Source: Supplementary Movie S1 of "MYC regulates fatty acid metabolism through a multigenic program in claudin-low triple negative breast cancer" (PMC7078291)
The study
The authors use isogenic human mammary epithelial (HME) cell lines, expressing TERT, MYC, a MYC mutant (T58A) or HER2, to study how the oncogene MYC relates to fatty acid metabolism in triple negative breast cancer.

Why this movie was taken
It shows the TERT HME cells, immortalised with telomerase reverse transcriptase and used as the comparison for MYC HME cells, which are filmed in a separate movie. Living cells on a thin layer of matrigel were given BODIPY-C12 (fluorescently labelled dodecanoic acid); the fluorescence reports the labelled fatty acid. Single panel, inverted fluorescence microscope, 40x objective, 400 ms exposure. The image is grey, with some pixels in red to yellow-white; the paper does not explain these colours, which may be a display scale for intensity. The stated timing is one image every 5 min for 6 h after adding the dye, but the file has 101 frames, more than that gives, so time per frame is uncertain. No clock or scale bar is visible.

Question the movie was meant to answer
How does the labelled fatty acid signal in these cells, and the cells' behaviour, change over time, if at all?

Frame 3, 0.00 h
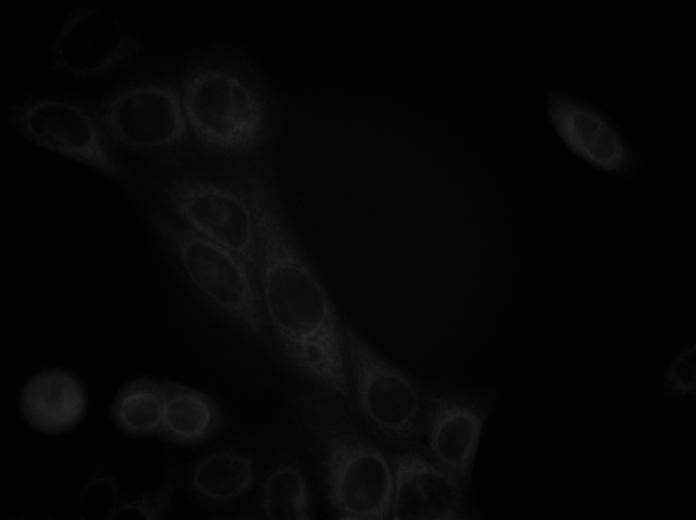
These are non-transformed human mammary epithelial cells, kept dividing by telomerase and serving as the low-MYC comparison for the MYC-driven line. Although it carries a 12-carbon chain, BODIPY-C12 has the overall length of an 18-carbon fatty acid and is used as a long-chain analogue (PMC4849650). Such fatty acids enter by diffusion across the plasma membrane or with help from membrane proteins. Acyl-CoA synthetases, largely on the ER and other internal membranes, then trap them as acyl-CoA and so help drive uptake (PMC3467455). The acyl-CoA can be built into phospholipids, stored as triglyceride in lipid droplets, or oxidised. Brightness here therefore reports net uptake and retention, and location hints at fate; brightness alone cannot separate uptake from oxidation or storage.

At this first time point the cells already hold a little label, and it sits in internal membranes. A faint rim outlines each nucleus and a fine mesh fills the surrounding cytoplasm, as expected for the nuclear envelope and the ER continuous with it, though mitochondria may contribute. Nuclear interiors are darker, and no bright droplet-like spots stand out, so there is no clear sign of storage yet. Most cells are spread in a loose, connected strand. One rounded cell and a closely apposed pair of nuclei look brighter, probably because they are thicker; the pair could be recent daughters, but no division has been seen.

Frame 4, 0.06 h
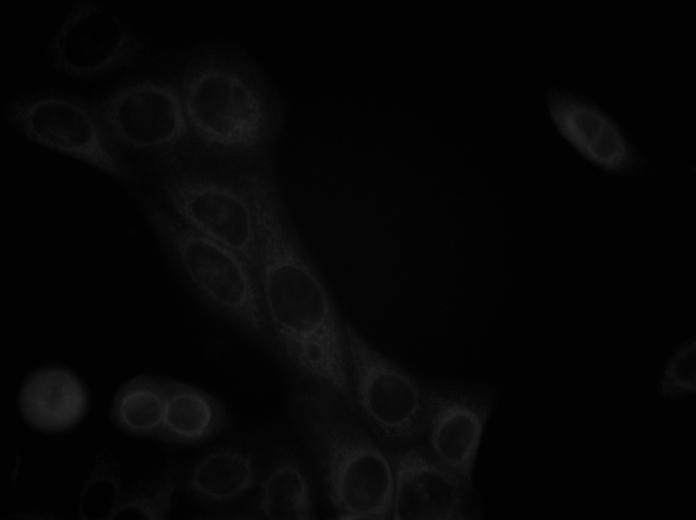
The cells have not measurably changed their fatty acid content over this single interval. BODIPY-C12 stays at the same low level in the nuclear rims and cytoplasmic mesh, no droplet-like spots have appeared, and the rounded cell and the paired nuclei keep their slightly higher signal. Free fatty acids generally cross membranes within seconds to minutes, so a flat signal here probably means the first, fast partitioning into membranes was already over. Any further rise would then depend on slower steps, such as acyl-CoA trapping and esterification into lipids, although a slow rise could be too small to see yet.

The cells also hold their positions and contacts, with only slight shifts in nuclear outline. In the isolated spindle-shaped cell, a faint line still crosses the nuclear region. It may be a fold in the nuclear envelope or the boundary between two apposed nuclei, and these frames cannot decide which.

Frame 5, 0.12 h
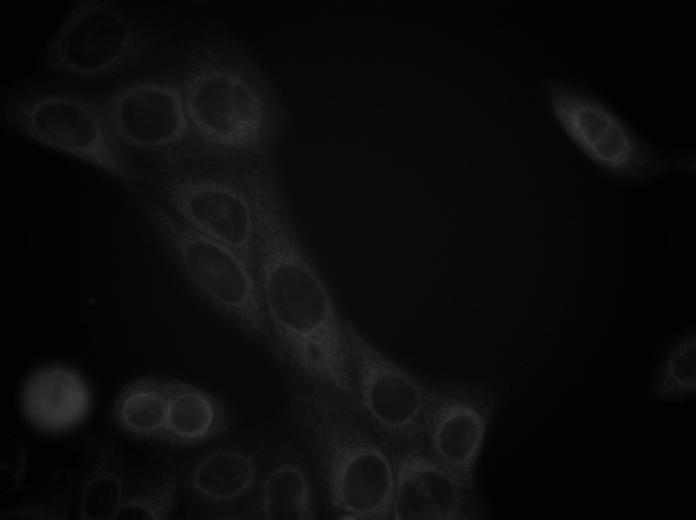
The cells now load BODIPY-C12 quickly. Nuclear rims and the cytoplasmic mesh brighten in nearly every cell within one interval, and thin outer cytoplasm that was barely visible can be made out. The cell-free area brightens too, by about half as much as the cells, so dye in the medium, out-of-focus light or a change in exposure explains a good part of the rise. With that subtracted, the strand cells still gain about a third, which favours real uptake into membranes. The label still follows ER-like membranes without clear droplet-like spots, so it is probably partitioning into membranes or entering phospholipids, with no visible storage yet. This weakens my earlier suggestion that fast partitioning was already over; loading seems to be continuing.

The rounded cell and the paired nuclei brighten without changing shape. In the spindle-shaped cell the line across the nuclear region is sharper and separates two compartments, making two apposed nuclei or a deeply cleft nucleus more likely than a shallow fold.

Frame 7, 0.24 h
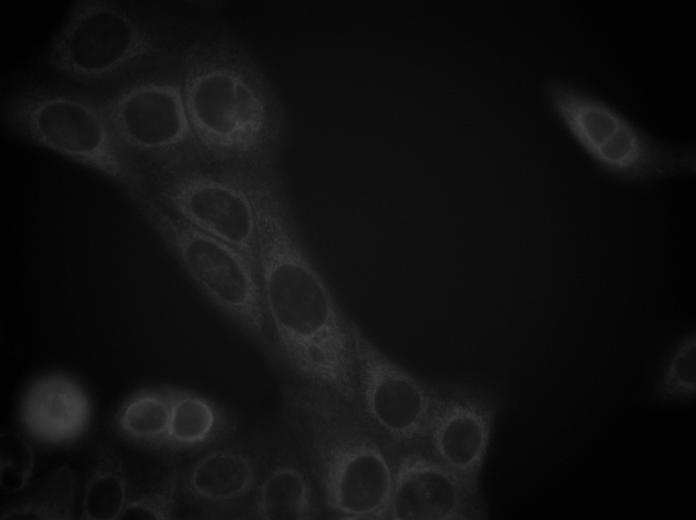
The cells go on taking up BODIPY-C12 at a good pace. The nuclear rims and ER-like mesh are clearly brighter and easier to resolve along the strand. The cell-free area rises by about half as much, so true uptake is smaller than it looks, but the signal above that background has still grown by nearly 30% in about 0.12 h. The label marks membranes rather than droplet-like stores. Below the large oval nucleus mid-strand, the mesh surrounds small dark rounded gaps. These are probably aqueous vacuoles, because neutral-lipid droplets would be expected to collect the labelled lipid over time, though unlabelled droplets are not excluded this early.

The paired nuclei press more closely together: one elongates and a bright seam sharpens where their rims meet, probably two apposed envelopes, with any plasma membrane between them unresolved. The pair and the rounded cell shift slightly together while the spread cells barely move, consistent with weaker attachment. In the spindle-shaped cell the partition stays sharp, which further supports two nuclei or a deep cleft.

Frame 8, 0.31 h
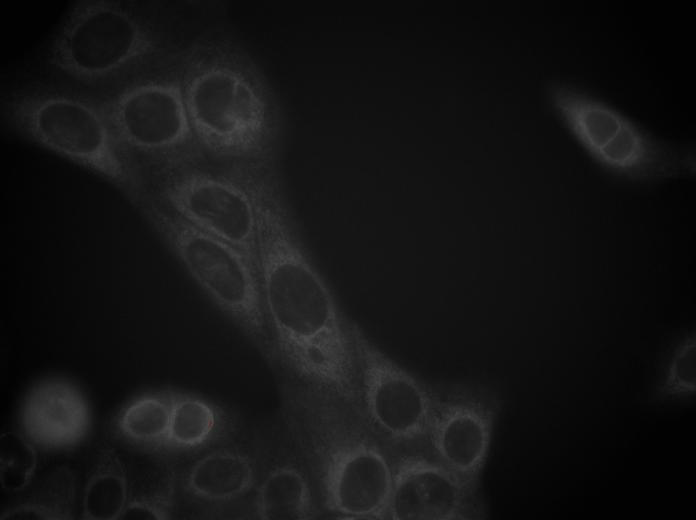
The cells keep loading BODIPY-C12 briskly, still into ER-like membranes. In this one interval their signal above the cell-free area rises by nearly a fifth, and it is now roughly double that in the first image, so these early minutes are a main phase of uptake rather than a slow trickle. The perinuclear mesh is brighter and crisper along the strand, while nuclear interiors stay darker and no droplet-like spots appear. The first colour-marked pixels sit on the outer nuclear rim of one of the paired nuclei. If that scale reports intensity, this membrane is the first to cross its threshold, probably because this compact cell is thick and stacks more membrane in the light path. It is a small patch on an already bright rim, so it is not evidence of a lipid droplet or of faster uptake.

Below the large mid-strand nucleus, one rounded gap stays dark as the membrane around it brightens. Its continued exclusion of label modestly favours an aqueous vacuole over a lipid store.

The seam between the paired nuclei now looks broader and softer, so the closer pressing I described earlier may have been only a small shift in focus or tilt.

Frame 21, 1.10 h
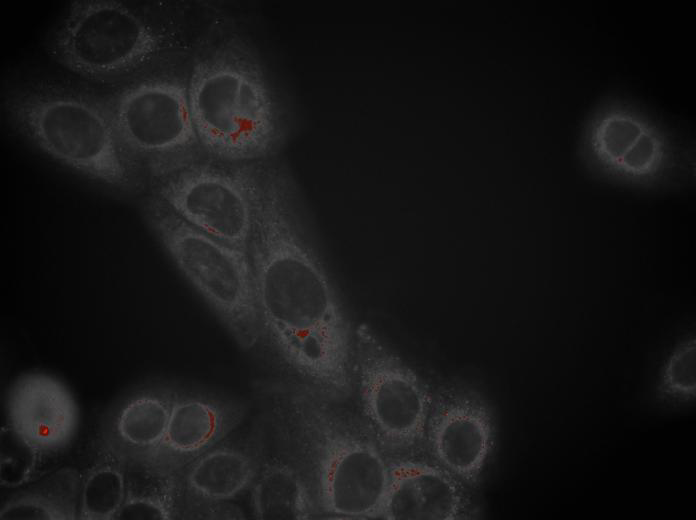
The cells are now concentrating BODIPY-C12 in particular compartments beside the nucleus, on top of continued loading of the ER-like mesh. Signal above the cell-free area has grown by about 45% since 0.31 h, while the cell-free area itself first peaks and then dims slightly. That opposite movement is strong evidence for real uptake. The gain is slowing, since most of it came before about 0.9 h. The threshold patches appear one cell after another and then persist: a crescent on one of the paired nuclei, a clump by the cleft nucleus high in the strand, and a spot below the large mid-strand nucleus. Their one-sided position suggests Golgi or nearby endosomes and lysosomes, so thickness alone, my earlier explanation for the crescent, now looks insufficient. The display threshold makes a gradual rise look sudden.

The rounded cell gains a compact spot that grows and develops a brighter centre, possibly a lipid droplet or a lysosome. Fine puncta now speckle several spread cells and could be early droplets, though without a droplet marker storage is unproven.

The mid-strand gaps enlarge and stay dark, strengthening the vacuole reading. The isolated spindle-shaped cell draws in its tapered ends and becomes round in outline. Its dim footprint does not shrink, so it may be reshaping rather than detaching; a tiny patch crosses threshold where its partition meets the nuclear rim. The partition persists, and no division is seen.

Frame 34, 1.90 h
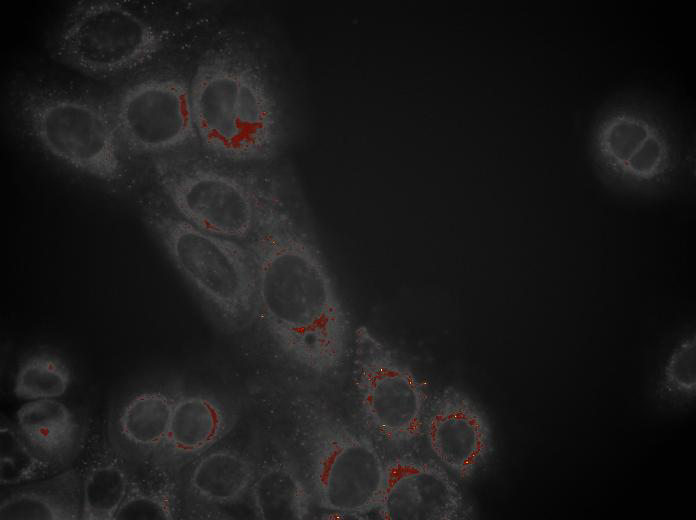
The rounded cell divides, so its rounding was mitotic, not simply the weak attachment I suggested. It elongates, pinches at its equator by about 1.35 h, and is two apposed daughters by 1.47 h. An actomyosin ring probably drives the furrow. By 1.78 h each daughter shows a dark nuclear interior, consistent with the nuclear envelope reforming and excluding membrane-bound label. The large BODIPY-C12 spot survives division and goes to one daughter, while the other carries a smaller patch. Because the Golgi normally disperses in mitosis, this persistence favours a lysosome or lipid droplet cluster.

Interphase cells keep accumulating label beside the nucleus. The clump by the cleft nucleus spreads, and cells at the strand's lower end gain rings of perinuclear puncta with a few brighter peaks, possibly endolysosomes or early droplets. Nuclear interiors stay dark, and uptake still differs between neighbours.

The mid-strand gaps have shrunk to one small dark spot, reversing their earlier enlargement; an aqueous vacuole emptying or moving out of focus could explain this.

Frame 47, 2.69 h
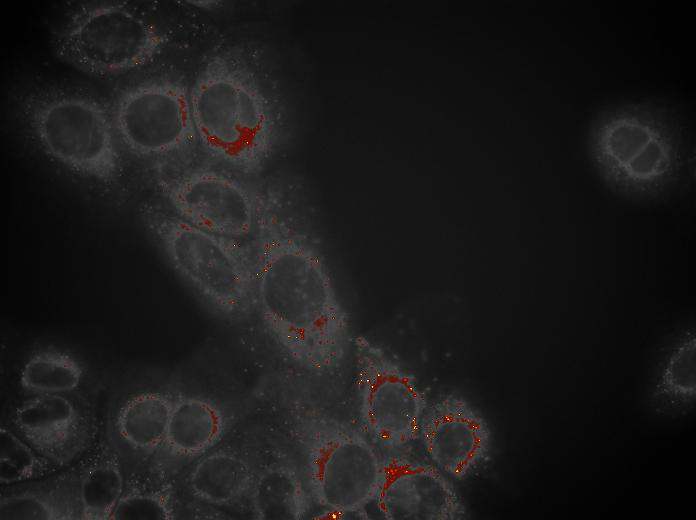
The two daughters of the recent division are leaving their mitotic shape. They flatten, their dark nuclear regions become clearer, and their bright cytoplasm dims as the light path through them shortens. The compact BODIPY-C12 spot shrinks away by about 2.3 h in one daughter and by about 2.5 h in the other, leaving only faint specks. The spots lay on the sides of the daughters facing away from each other, where the spindle poles would have been. Recycling endosomes are known to concentrate around the spindle poles in mitosis, whereas lysosomes disperse (PMC4756281). The spots may therefore have been endosomes or other membranes gathered near the centrosomes, now spreading as the interphase layout returns. This weakens my earlier preference for a lysosome or droplet cluster, though flattening alone would also dim them.

Elsewhere the label becomes more punctate. The clump below the large mid-strand nucleus breaks into pieces and scattered specks, and its dark gap narrows to a faint spot that is still just visible. Neighbouring cells gain perinuclear puncta. The cells at the strand's lower end keep the strongest accumulations, while the isolated cell with the partition stays low. The puncta could be endolysosomes or small droplets; storage remains unproven.

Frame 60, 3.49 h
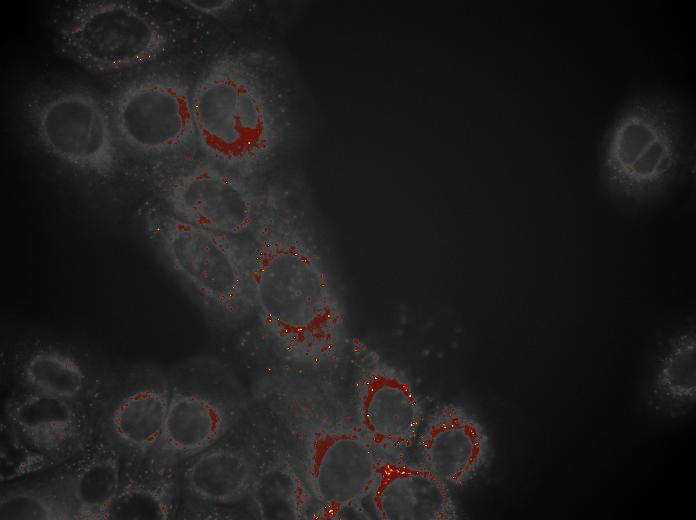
The cells keep moving BODIPY-C12 into organelles beside the nucleus, faster than the surrounding mesh brightens. The cell-free area brightens by about 15%, which pushes more pixels over the display threshold. With that rise subtracted, the strand cells' overall signal gains only about 4%, yet the bright perinuclear area still grows by about half, so local concentration within cells is real. Beneath the large mid-strand nucleus, the scattered specks fill in from about 3.06 h and join into a band hugging the nucleus by 3.49 h, covering the last of the dark gap. The splitting I described earlier was therefore not lasting dispersal. At the strand's lower end, perinuclear crescents thicken and small bright peaks multiply. Bands with puncta embedded in them would fit Golgi or dense ER, with endolysosomes or early lipid droplets among them; the movie cannot separate these.

Uptake remains uneven. The recent daughters stay dim. The isolated cell with the partition again shows only a tiny patch on its nuclear rim, at the site that flickered over threshold around 0.9 to 1.9 h, so this is not a new accumulation. A thin dark line now separates the paired nuclei, modestly favouring two adjoining cells over one binucleate cell. No new division is visible.

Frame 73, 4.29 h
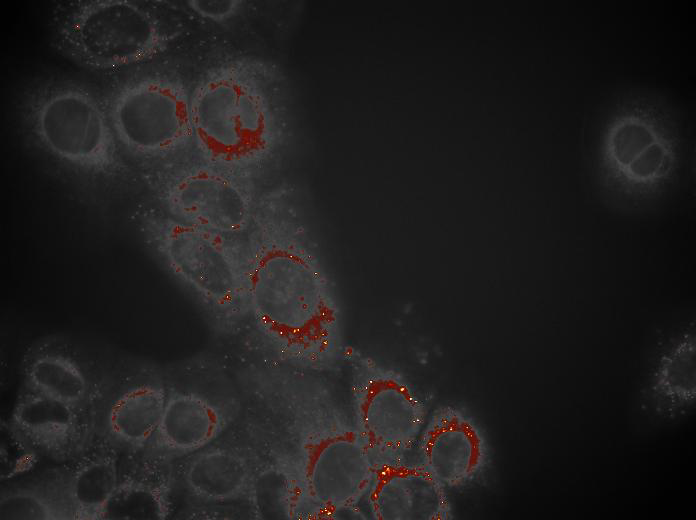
The cells now redistribute BODIPY-C12 more than they gain it. Once the slow rise of the cell-free area is subtracted, the strand cells' overall signal is flat, so entry may be nearing balance with metabolism and efflux, although dye depletion or bleaching could also flatten it. The perinuclear caps nevertheless keep gaining contrast over the cytoplasm beside them, so label is still being concentrated locally. In the large mid-strand cell the lower band fills in and stays joined, and by about 3.92 h scattered specks above the nucleus have become a continuous crescent. Around the cleft nucleus an arc extends over the side opposite the original clump, and at the strand's lower end the outer crescent thickens. Short arcs also mark the two oval nuclei higher in the strand. Smooth caps with separate bright puncta on them fit a membrane-rich Golgi or ER region with endolysosomes or small droplets among it, but do not prove storage.

Neighbours still differ. The recent daughters stay dim, and the isolated cell loses its tiny rim patch while keeping its partition, so that patch was only a marginal threshold crossing. No new division is visible.

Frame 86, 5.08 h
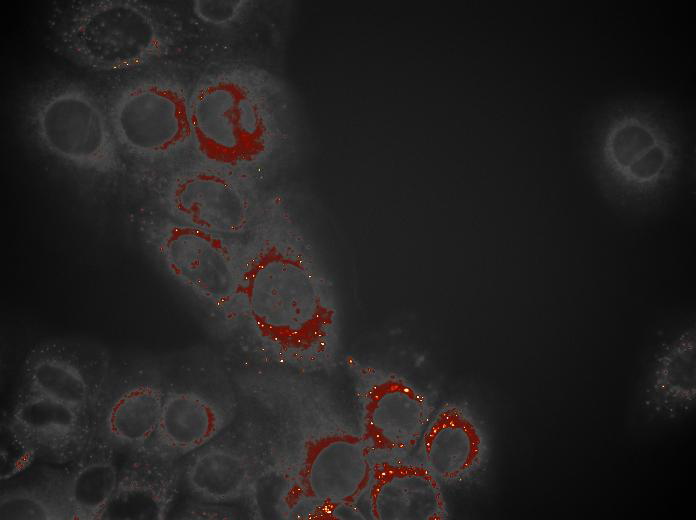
The cells concentrate more BODIPY-C12 beside their nuclei, and their overall signal rises slightly again, mostly after about 4.7 h. The cell-free area brightens by about 15% over the same time, so a general shift in medium signal or illumination explains part of the apparent growth and the display threshold exaggerates it. After subtraction the cells gain only about 3% overall, but the bright perinuclear area grows by about 30%, which supports real local gain. The mid-strand cell's upper crescent extends down one flank toward the lower band, mostly after 4.8 h, and the lower-end cells' crescents wrap further round their nuclei. The two oval nuclei higher in the strand, marked until now only by short arcs, gain long crescents, so the caps are spreading to cells that had lagged.

In the cleft-nucleus cell, label fills the indentation as a continuous column, supporting a deep cleft occupied by cytoplasmic membranes. Bright puncta multiply within the lower-end caps, consistent with ongoing esterification into small droplets or delivery to endolysosomes. Specks over the mid-strand nucleus are probably organelles above or below it.

The paired nuclei, recent daughters and isolated partitioned cell change little, so retention remains cell-specific. No new division is visible.

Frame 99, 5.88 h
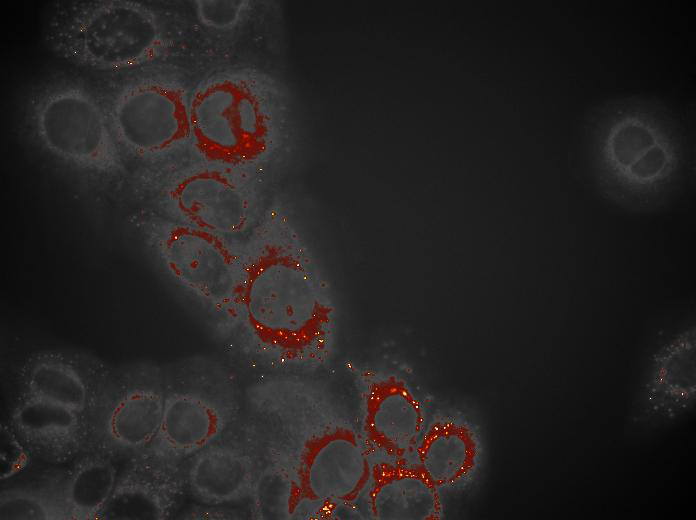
The cells with the highest retention keep adding BODIPY-C12 to established perinuclear membranes. Overall signal above the cell-free area rises only about 2%, so the gain is local. In the cleft-nucleus cell the cap nearly encircles both lobes, and brighter peaks within its lower part, faint at the start of this interval, strengthen, so label there is concentrating further as well as spreading. At the strand's lower end, label closes further round the smallest nucleus as its upper margin indents, and embedded puncta shift among neighbouring frames, as expected of mobile endolysosomes or small droplets. The two oval nuclei higher in the strand continue to lengthen their crescents.

The mid-strand cap grows modestly. Several specks over that nucleus persist and shift with it, and one becomes ring-like; this makes nuclear-envelope invaginations at least as likely as the overlying organelles I favoured earlier.

The uppermost cell's dark nuclear region carries scattered pale specks, as it has for several hours, probably organelles above or below the nucleus, with label gathering along one side of its rim. The paired nuclei, recent daughters and isolated partitioned cell remain nearly unchanged, so retention still differs between cells, and no new division is visible.

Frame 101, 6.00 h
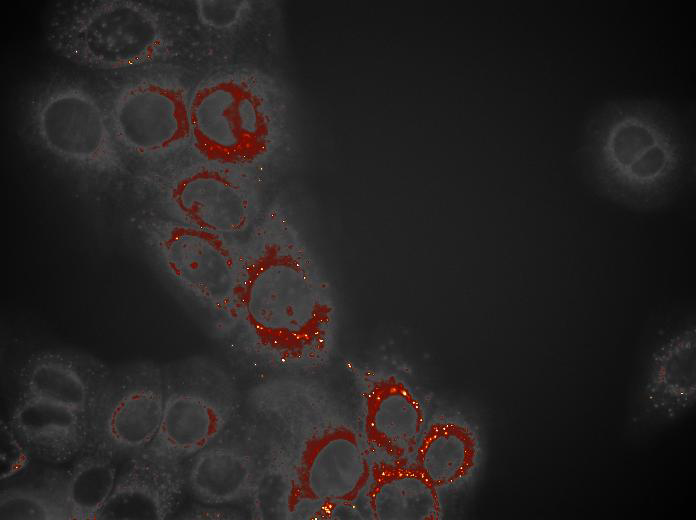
The cells have not measurably changed their BODIPY-C12 content over these last two intervals. The perinuclear caps around the cleft nucleus, the large mid-strand nucleus and the lower-end nuclei keep their extent, so any remaining net gain is too slow to resolve here. A true balance between entry and loss is not shown.

Within that stable pattern, small organelles keep moving. Bright puncta in the mid-strand cell's lower cap change spacing from frame to frame, and several come to lie close together on one side. This fits endolysosomes or small droplets jostling along the cytoskeleton, although small focus shifts could contribute. The ring-like speck over that nucleus now looks solid, so its shape gives little support to the envelope invaginations I favoured. In the uppermost cell, pale specks still stand out over the darker nuclear region, consistent with labelled organelles above or below it.

The recent daughters and the isolated partitioned cell remain dim, so retention differs between cells to the end. The partition persists, and no new division is visible.

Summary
The TERT-immortalised mammary cells take up BODIPY-C12, hold it first in internal membranes, then concentrate it in organelles around the nucleus. Such cells generally trap fatty acids as acyl-CoA, then build them into membranes, store them or oxidise them; the movie shows location and retention, not these reactions.

Uptake is fast at first. Signal above the cell-free area roughly doubles by 0.31 h, in nuclear rims and an ER-like mesh, and by 1.10 h has reached about 85% of its final value. After that the overall gain is small and flattens between about 3.5 and 4.7 h. Concentration beside the nucleus continues throughout: one-sided patches and fine puncta by 1.10 h, joined bands by 3.49 h, and caps that reach lagging cells and extend to nearly 6 h. Caps probably combine ER or Golgi membrane with endolysosomes or small lipid droplets.

One rounded cell divides between about 1.35 and 1.47 h, and its daughters flatten and dim. An isolated spindle-shaped cell becomes round by about 1.1 h. Most strand cells keep their places and contacts.

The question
The movie answers partly. Labelled fatty acid clearly increases and becomes perinuclear and punctate: compare 0.00 and 0.31 h (mesh brightening), 1.90 h (patches), 4.29 h (caps) and 6.00 h (broad caps with bright puncta). The pattern is quick loading, then slow local concentration, with several cells staying dim. Behaviour changes little: cells mostly hold position, with one division, one change of shape and no obvious death.

In the companion MYC movie, shown with a similar colour threshold, cells retain more: at the end about 11% of the field is over threshold, against 4% here. Rounded and dividing MYC cells brighten across most of the cell body, whereas the dividing TERT cell crosses threshold only in small patches. MYC cells also rearrange faster: over about 0.7 h the image pattern correlates at 0.75, against 0.97 here. This agrees with the authors' caption, but it is one field each and the MYC field is more crowded.

Absolute uptake, storage and oxidation remain unresolved. The cell-free background rises early and again from about 1.5 h to the end, and with the colour threshold this exaggerates late growth. Time per frame is uncertain.

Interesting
First, neighbouring cells retain very different amounts of label. At 6.00 h the cleft-nucleus and lower-end cells have broad caps, while the recent daughters and isolated cell lack them. This could reflect metabolic state, cell-cycle stage or cell thickness. I am confident of the difference, not its cause. Combine a cell-cycle reporter and volume marker with confocal imaging, then inhibit acyl-CoA synthetases.

Second, the dividing cell's compact label persists through cleavage, unequally between daughters, then disperses by about 2.5 h. Organelles, such as recycling endosomes, might be gathered near the spindle poles and inherited unevenly. Confidence is low from one division. Image many divisions with LysoTracker, Golgi, recycling endosome, centrosome and droplet markers.

Third, a partition crosses the isolated cell's nuclear region throughout, and membrane label fills the cleft in another nucleus. This could mean binucleation or deep lobulation, perhaps from failed cytokinesis or nuclear deformation. The structures are clear; their origin is not. Use lamin, DNA and plasma-membrane labels in three dimensions, with lineage tracking.

